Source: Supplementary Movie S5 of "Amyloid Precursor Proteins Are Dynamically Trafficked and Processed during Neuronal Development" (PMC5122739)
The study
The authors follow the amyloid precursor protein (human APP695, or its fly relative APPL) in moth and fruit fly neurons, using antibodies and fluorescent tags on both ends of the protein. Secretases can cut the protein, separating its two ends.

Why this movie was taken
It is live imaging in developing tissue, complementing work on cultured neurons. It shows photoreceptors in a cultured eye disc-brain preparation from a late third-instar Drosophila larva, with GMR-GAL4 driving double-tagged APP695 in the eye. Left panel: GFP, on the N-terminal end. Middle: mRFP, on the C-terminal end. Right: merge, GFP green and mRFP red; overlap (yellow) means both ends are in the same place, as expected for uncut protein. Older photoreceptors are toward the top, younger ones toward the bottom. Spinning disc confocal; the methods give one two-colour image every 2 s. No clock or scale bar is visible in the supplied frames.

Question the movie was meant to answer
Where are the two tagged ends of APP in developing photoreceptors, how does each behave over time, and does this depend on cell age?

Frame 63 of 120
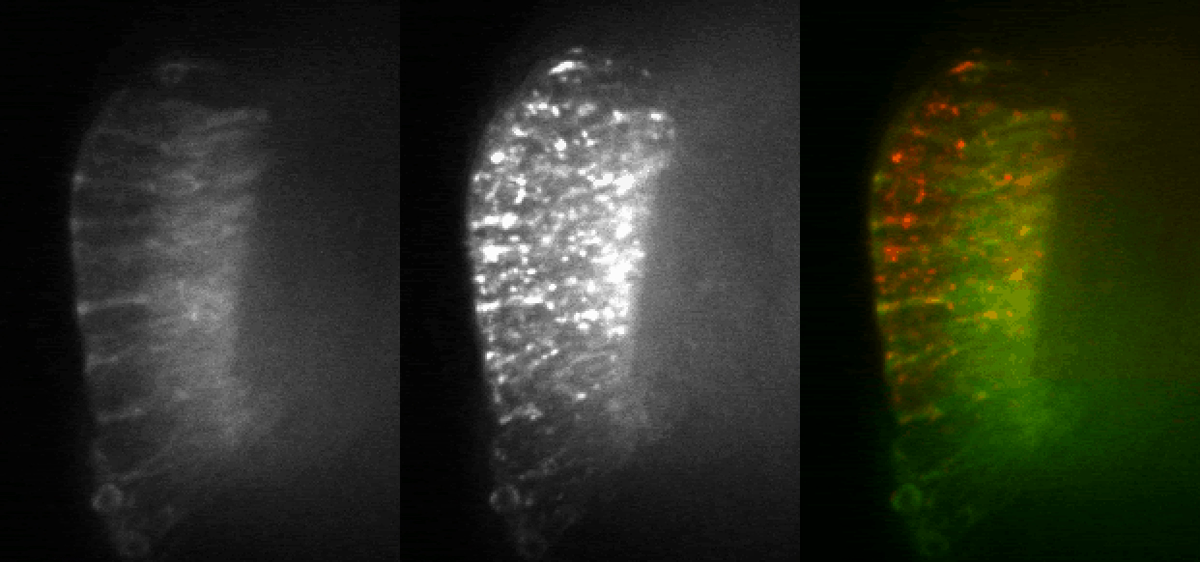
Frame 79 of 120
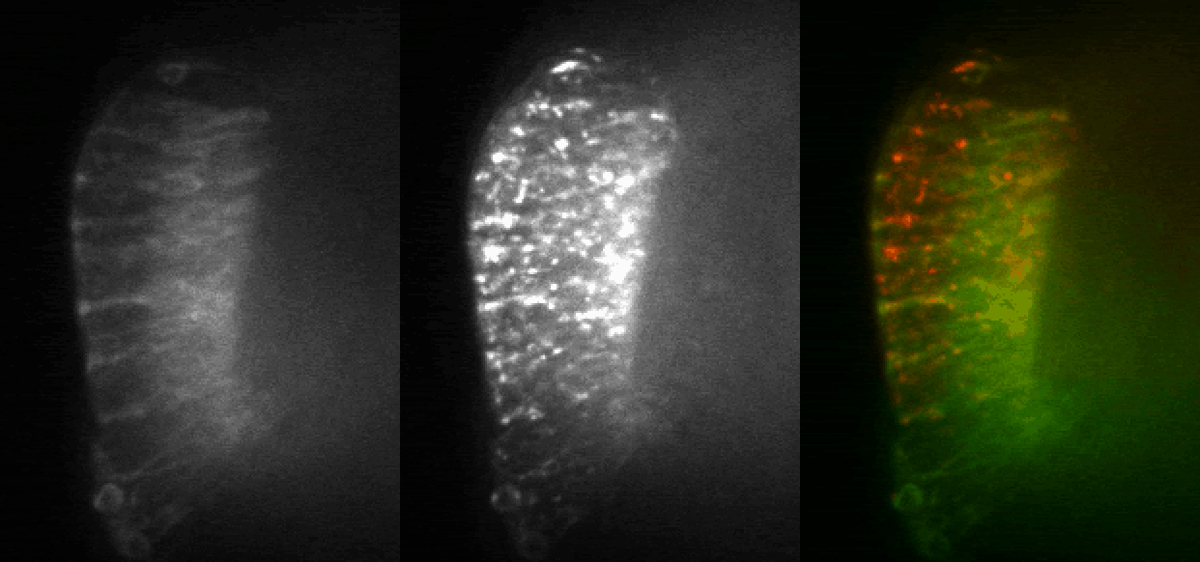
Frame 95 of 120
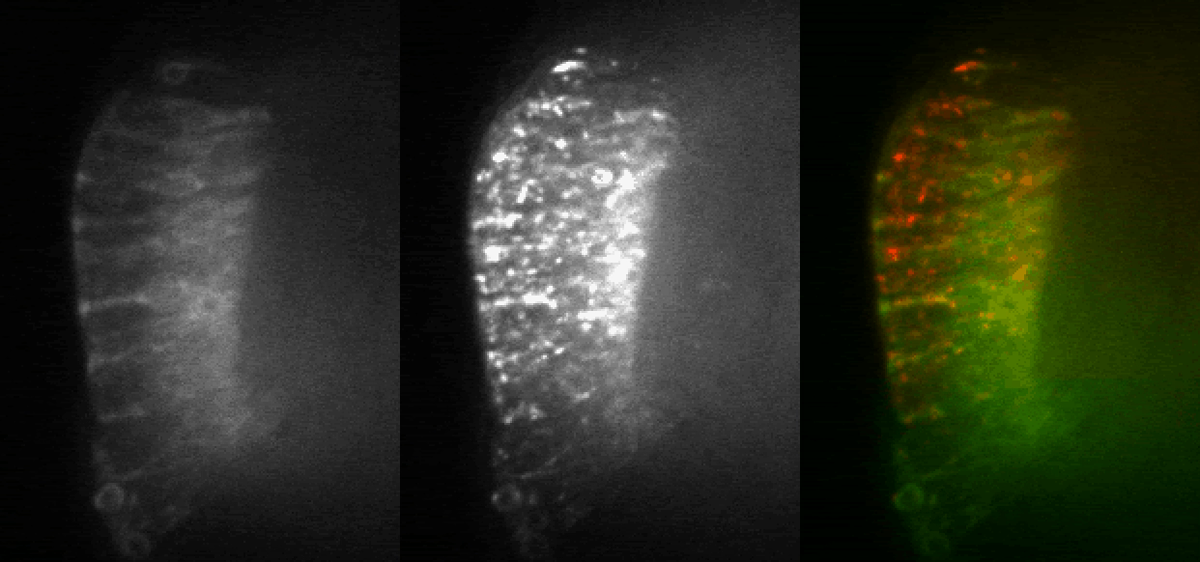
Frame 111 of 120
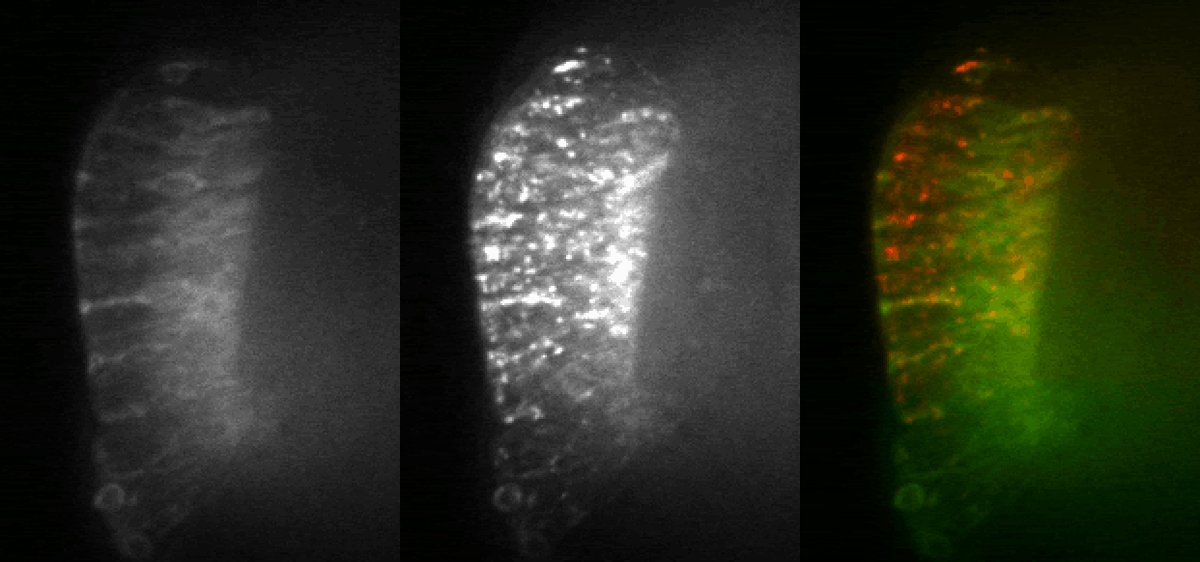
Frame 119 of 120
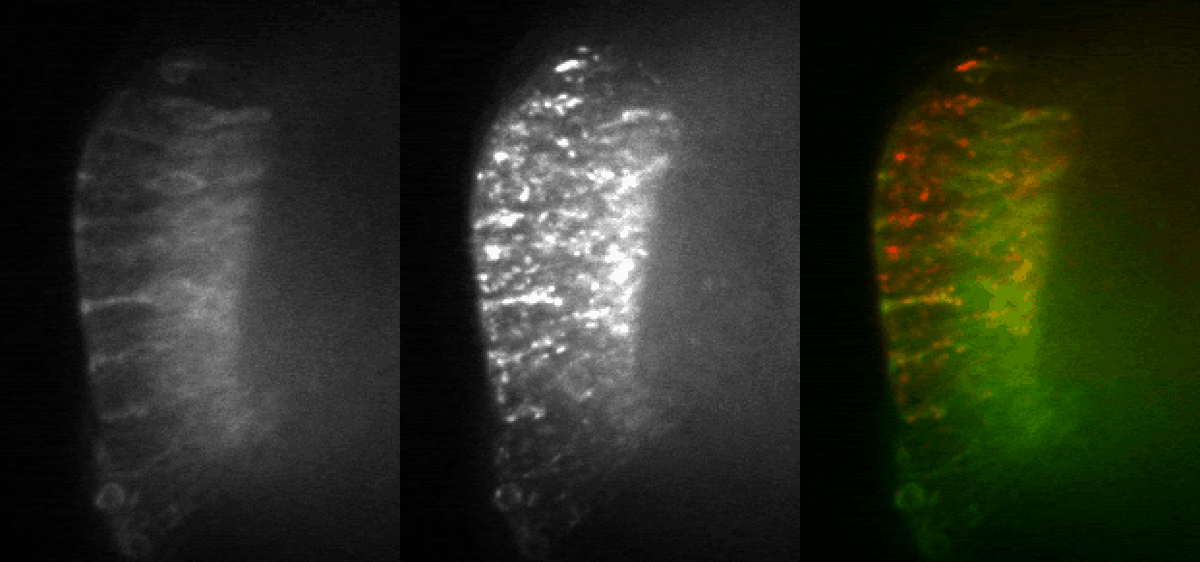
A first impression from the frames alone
A C-terminal mRFP cluster becomes a cup, then a ring, then a flattened oval. Seen: a bright cluster opens into a cup by about frames 75-79, reads as a ring around a dark centre by about frames 85-95, and is a narrower oval by frames 111-119. It stays in place and keeps its mRFP. No matching N-terminal GFP peak is visible. Neighbouring bodies do not make a similar ring. Known: swollen late endosomes or lysosomes can carry membrane-bound cargo on their limiting membrane. Inference: an enlarged compartment may form and partly collapse within tens of seconds, with C-terminal fragments on its rim. The nearby band sharpens over the same period, so a plane shift through a pre-existing hollow body, or vesicles clustering around a gap, remains a strong alternative.

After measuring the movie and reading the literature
APP spots briefly look like a ring
In one place in one fly eye movie, bright patches of the red-tagged end of APP close around a gap that was already dark, which probably reflects bodies drifting together rather than one compartment swelling and collapsing.

First, the limits. This is one event at one site in the only photoreceptor movie. The tests that would settle it (z-stack, organelle markers, contact or fusion) cannot be run on these pixels.

Older photoreceptors here carry large bright bodies labelled by the C-terminal mRFP tag. The first reader saw one cluster open into a cup, become a ring and flatten, and suggested an endosome that swells and partly collapses. The later shapes are real: a cup at frames 74-82, a near-closed ring at 86-106, and a filled oval after 110. With each image shown twice, this takes about 50 s.

The claimed opening is not what the pixels show. The future centre was already dark at frames 10-62, and it brightens, rather than darkens, through the ring phase. The right-hand patch stays in place and does not hollow out. The left patch moves inward by 6.6 px after drift correction, more than 87% of 101 tracked spots, and a top spot moves across the mouth. So I favour mobile patches closing around an existing gap, at about 65%.

Several measurements limit that reading. The left and right patches are already joined along the lower rim before frame 67, so an open cup existed and the patches may belong to one body. The top-spot track is broken, many pixels are clipped, and 7 of 135 neighbouring spot pairs approach as much, so the movement is uncommon but ordinary. Fine detail also rises in the nearby band while staying flat in the whole field. A local tilt through a pre-existing cup therefore stays at about 25%. Swelling or reshaping of one compartment gets about 7%.

The ring itself is only marginal in this crowded field. A filter that finds a planted ring ranks the site first in 2 of 60 images, and gives similar scores here before the event and at unrelated gaps. GFP forms no ring, but a fixed GFP point lies by the lower rim.

The source paper's Fig. 15E panel 4 shows the cup-like group, unmarked; the passages read do not mention it. The nearest work opened, in HeLa cells, shows contacts, clustering and ring-shaped late endosomes and lysosomes with markers. What is left as new is one unidentified example in a fly photoreceptor. The four other movies hold no photoreceptors, and the filter hits inspected there were fixed gaps or clusters.

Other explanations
Slow plane shift or tilt through a pre-existing cup or hollow body, about 25%. The decisive test, a z-stack, cannot be run. FOR: fine detail in the nearby band rises from about 7.0-7.7 to 9-10 from about frame 70; the lower rim was continuous beforehand. AGAINST: fine detail is flat over the whole field (14.1 to 13.8) and in GFP, with no jump in frame correlation. A local tilt is not excluded.
One compartment reshaping, including swelling and partial collapse, about 7%. FOR: continuous lower rim before frame 67 and a smooth ring later. AGAINST: the dark centre predates the event and fills; about 5 µm is very large for an endosome in these slender cells (established knowledge, rough scale).
Chance overlap of bodies in different cells, or clipping making a ring from a crowded group, about 3%. FOR: many unrelated gaps score as high and pixels clip. AGAINST: patches persist for tens of seconds.

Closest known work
Nearest opened: PMC5379943 (passages): HeLa, live every 2 s, brief Rab7-Arl8b contacts, clustering of late endosomes and lysosomes, ring-shaped structures. Same kind of behaviour; there the compartments are identified. Left as new here: only one unlabelled example with APP C-terminal tag in a fly photoreceptor.
PMC5122739 (source, opened): same movie; C-terminal vesicles moving; ring not described.
PMC8186482 (passages): small vesicles tethered around multivesicular bodies after VAMP7/VAMP8 loss; mutant, electron microscopy, much smaller.
PMC12143387 (passages): autophagosome-lysosome clusters in Syntaxin17-deficient fly cells; other tissue, mutant.
PMC12361456 (passages): fly APPL on the limiting membrane of giant Rab11 compartments in gland cells; closest to the first reader's idea, but secretory compartments maturing over minutes.
PMC11498936 (abstract only): late endosome fusion modes in cells with huge vesicles.

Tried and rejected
Enclosed-dark-spot measure: not selective; many gaps elsewhere were deeper (30-50) than the ring centre (about 13-29).
Ring filter: finds a planted ring (44 against 3 before), but ranks irregular gaps beside rods as high, and reaches rank one at this site in only 2 of 60 images.
My first claim that the patches were fully separate before frame 67 was narrowed: they are separate straight across but joined below.
Raw left-patch motion of 8 px was reduced to 6.6 px after drift correction.
Whole-field defocus rejected; local tilt not rejected.
Frame doubling is regular and does not create the change.
Lower-rim spot could not be linked; top-spot track is claimed only from about frame 82, after a jump at 80. The left-peak jump at frames 115-119 is peak merging.
Ring filter on the other movies: high scores came from fixed gaps or clusters where inspected; peaks in movies 1 and 2 (up to 21 and 26) were not inspected closely.

